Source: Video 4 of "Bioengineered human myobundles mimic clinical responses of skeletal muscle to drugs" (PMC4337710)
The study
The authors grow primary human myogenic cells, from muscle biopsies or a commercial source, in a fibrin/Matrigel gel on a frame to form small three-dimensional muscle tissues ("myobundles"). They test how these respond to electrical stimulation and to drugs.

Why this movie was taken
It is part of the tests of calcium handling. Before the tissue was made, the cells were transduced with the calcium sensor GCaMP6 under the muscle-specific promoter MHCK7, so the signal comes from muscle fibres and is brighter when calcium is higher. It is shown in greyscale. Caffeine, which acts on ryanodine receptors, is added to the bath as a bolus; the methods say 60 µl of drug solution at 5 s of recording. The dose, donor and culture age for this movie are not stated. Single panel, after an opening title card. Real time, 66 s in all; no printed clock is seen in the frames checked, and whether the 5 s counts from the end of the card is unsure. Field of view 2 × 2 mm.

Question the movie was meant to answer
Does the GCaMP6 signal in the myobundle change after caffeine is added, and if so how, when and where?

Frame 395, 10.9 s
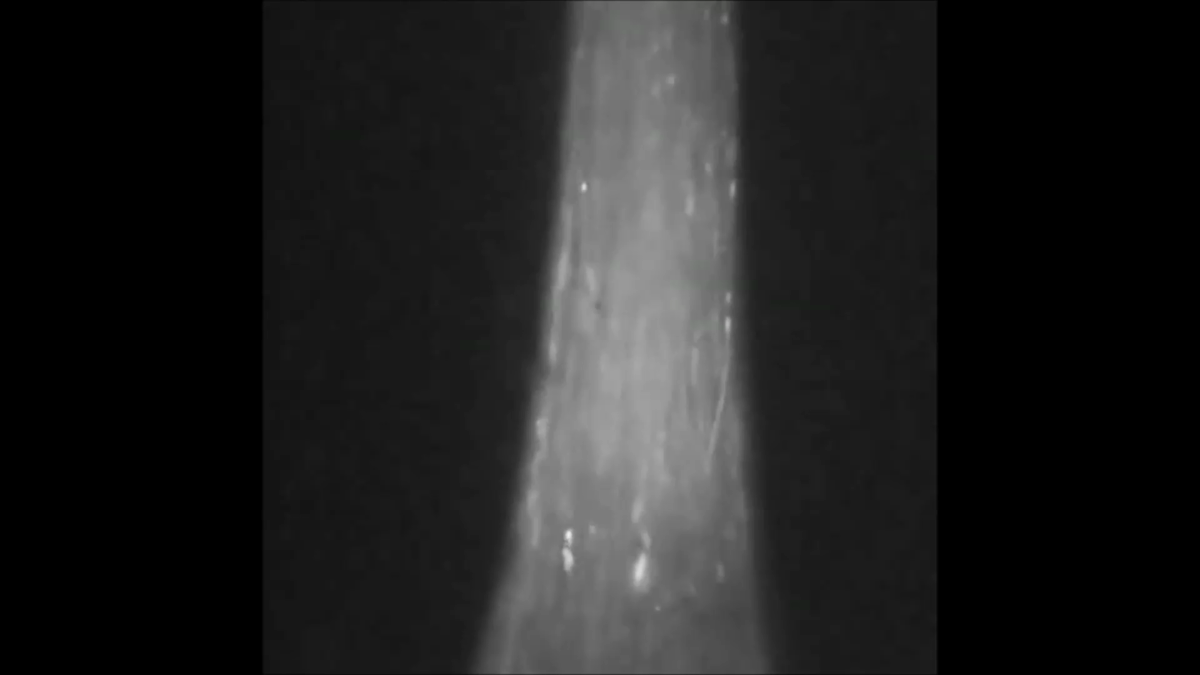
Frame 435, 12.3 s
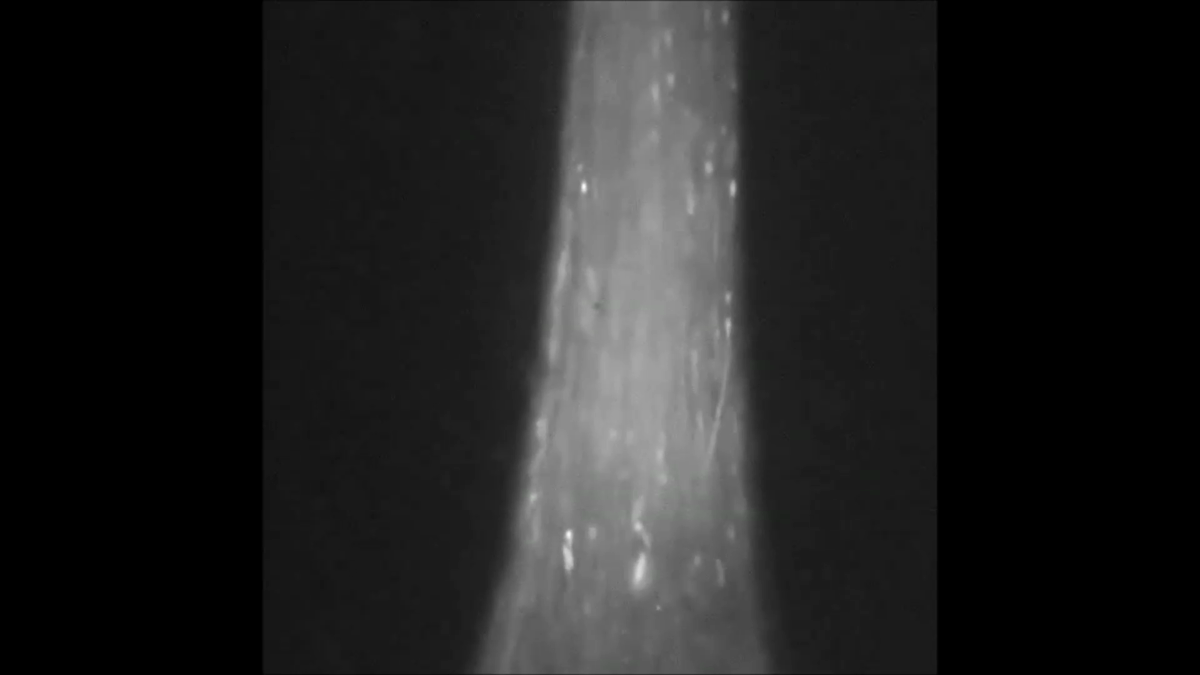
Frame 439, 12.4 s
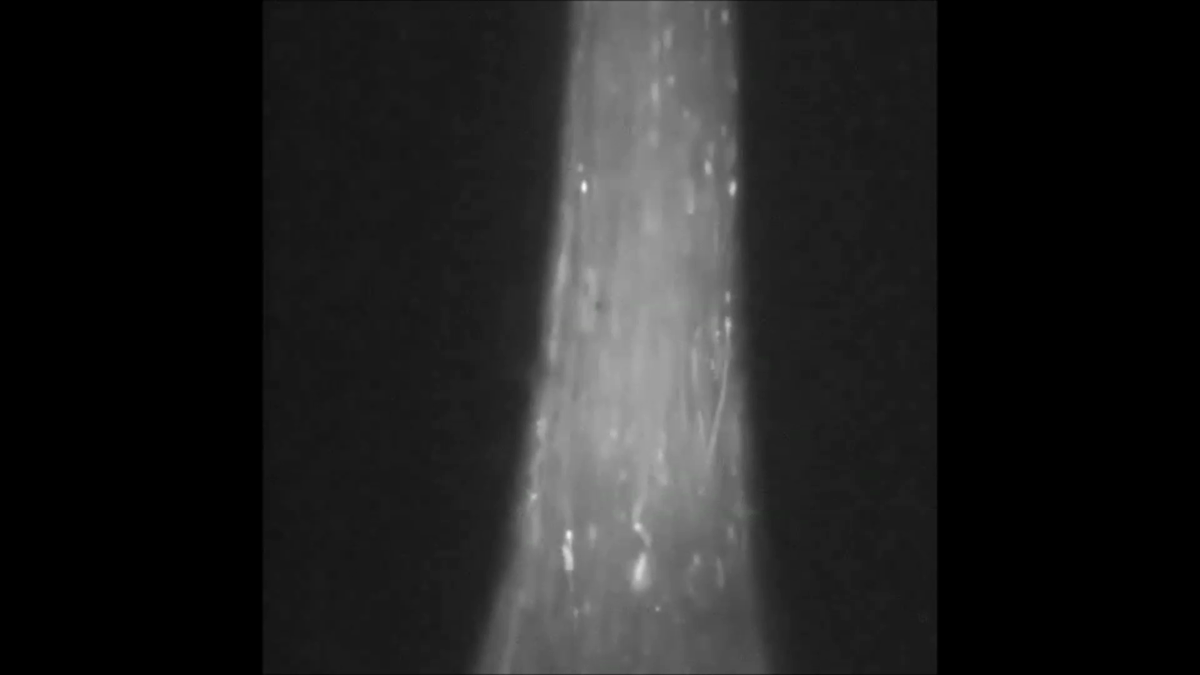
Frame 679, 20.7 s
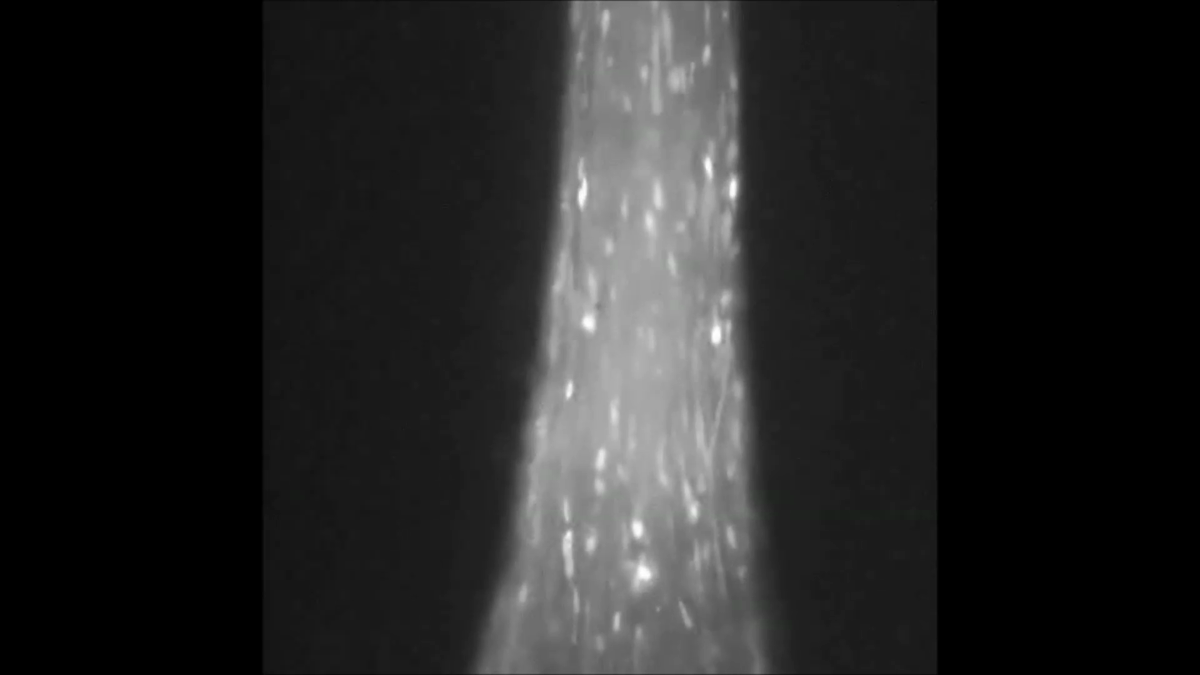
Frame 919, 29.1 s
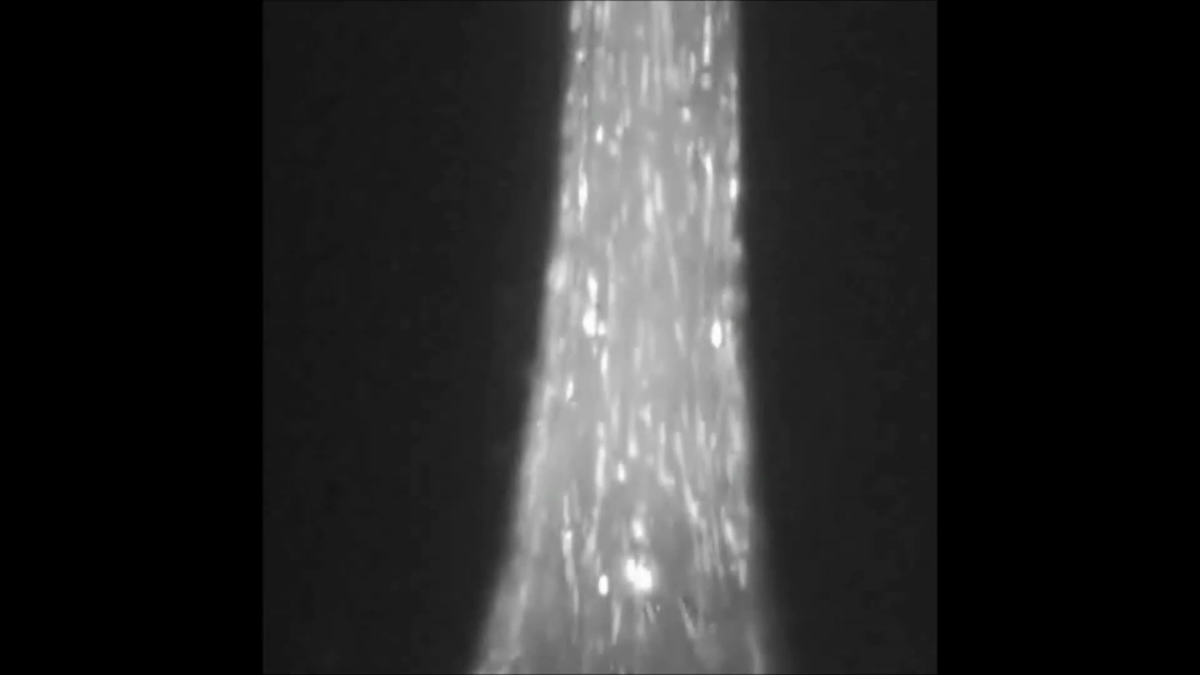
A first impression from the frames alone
Short compact cells raise calcium many seconds before the long aligned fibres. Seen: from about 5 to 20 s nearly all responders are short spindles or points, while lengthwise streaks become common only from about 20 to 30 s. Exceptions are the slender edge strand at 8-10 s and a short streak at the narrow end. Known: the MHCK7 promoter should limit the sensor to differentiating muscle cells, so these are unlikely to be fibroblasts. Inference: they could be unfused myocytes with more excitable stores, hypercontracted segments of myotubes, myotube ends, or superficial cells that meet the drug first. Their persistence as short bodies in a tissue meant to be fused is not explained by the background.

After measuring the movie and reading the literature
Caffeine lights muscle tissue patch by short patch
In one film of lab-grown human muscle, caffeine raised calcium in short patches about 35 micrometres long both early and late, and 14 of the 15 long streaks visible 23 seconds after the caffeine label had been built up from two or more separately lit patches.

What cannot be tested comes first. There is one caffeine film, no stain and no depth, so whether a bright body is a short cell or a piece of a fibre cannot be decided, and nothing here tests mechanism.

The first reader saw short bodies for many seconds after caffeine and long streaks later. That is what the film looks like: 5% of the lit area lay in objects over 150 um at 19 s, 56% at 31 s and 71% at 39 s (caffeine label at 8 s).

The suggested meaning, short cells answering before long fibres, does not hold for most of the signal. New risers have a median length of 30-39 um in every window from 9 to 49 s. In 77 domains, length 8 s after onset does not depend on onset time (rho 0.05). I then asked how long streaks came about: 14 of 15 present at 31 s contained two or more separately lit patches, and none had 70% of its area lit within 1.1 s. Streaks in this film are mostly accumulations of patches.

Some counts go the other way. Onset length exceeded 150 um in 0 of 36 bodies before 20 s but 3 of 46 later. Only 4 of 801 newly lit pieces were long, and all came at about 35 s. So a small late set of sudden long ignitions is real. The slender early strand was seen to lengthen, so it is not proof of an early long ignition. Faint long streaks may also be missed: synthetic ones were recovered in 4-10 of 10 trials.

Joining may be simple crowding. Patches do not line up lengthwise beyond chance (18 pairs, 18.2 expected), and lags along and across the axis are alike beyond 20 um, so spread along a fibre is not shown. Acetylcholine lights long streaks (7/14 to 8/26 risers over 150 um), but in another bundle and in a response lasting about a second, so part of the contrast may be speed.

Early bodies are neither nearer the visible edge nor narrower, which weakens the surface-cell idea. Mouse myoblasts answer caffeine slowly and weakly, which weakens readier unfused cells; short cells may still be present.

The paper plots the whole-bundle caffeine rise; its acetylcholine supplement and structure figures do not show this pattern. What is new is a description of one film.

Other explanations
1) Unfused myocytes or short myotubes (about 0.3 as the identity of many bodies; below 0.15 as an early class distinct from late fibres). For: some bodies stay 40-60 um long with sharp ends; no lengthwise alignment; all 4 sudden long ignitions are late. Against: short onsets continue to 49 s; mouse myoblasts answered caffeine slowly with lower peaks than myotubes; the paper's 127 GFP-marked fibres include none plotted with one nucleus, but this counts only what was called a myofibre. Decisive test, impossible here: post-hoc nuclear and membrane staining.
2) Surface cells meet the drug first (about 0.1). Against: onset does not follow distance from the visible edge (rho 0.12, p=0.30); transverse width 20.8 um early and late. Depth towards the camera cannot be measured.
3) In-focus parts of long fibres. Not excluded; needs confocal sections. Against as sole cause: acetylcholine shows long streaks at similar scale, in another bundle.
4) Hypercontracted segments. Not excluded. Against: shifts <=0.7 px, though static texture may hide local movement; bodies lengthen.
5) Threshold and glare. Contributes to cumulative streaks; does not explain equal onset size throughout.

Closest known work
Nearest opened: PMC4337710 (source): same movie and dose, whole-bundle average; left as new is only the patch-by-patch order within one bundle.
PMC2838219 (opened): mouse primary cells; 32 of 36 wild-type myoblasts answered 20 mM caffeine, slowly with a peak near 3 min and lower than myotubes. Same: caffeine response before fusion. Differs: 2D, mouse, cells recorded singly, no order within a tissue.
PMC11336985 (opened) and PMC5760720 (opened): human engineered muscle; keyword search for caffeine gave no match in either.
Abstract openings only: PMC5593883, PMC7769825 (caffeine sparks in frog fibres).

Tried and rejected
Onset against edge distance (rho 0.12, p=0.30) and position along the bundle (rho 0.00): no relation. Lengthwise alignment: 18 pairs, 18.2 expected, 95% 11-27, so no evidence for shared fibres. Axial front speed (11-52 um/s IQR, 35 objects) dropped because transverse lags are similar. Diffuse tissue brightens alongside the objects (dF/F 0.036 against 0.10 at frame 421), but scattered light prevents reading deep-fibre latency. Withdrawn from the first draft: that true long responders were shown both early and late; only the late ones pass the single-step test (4 of 801). Searches without a closer paper: checks.

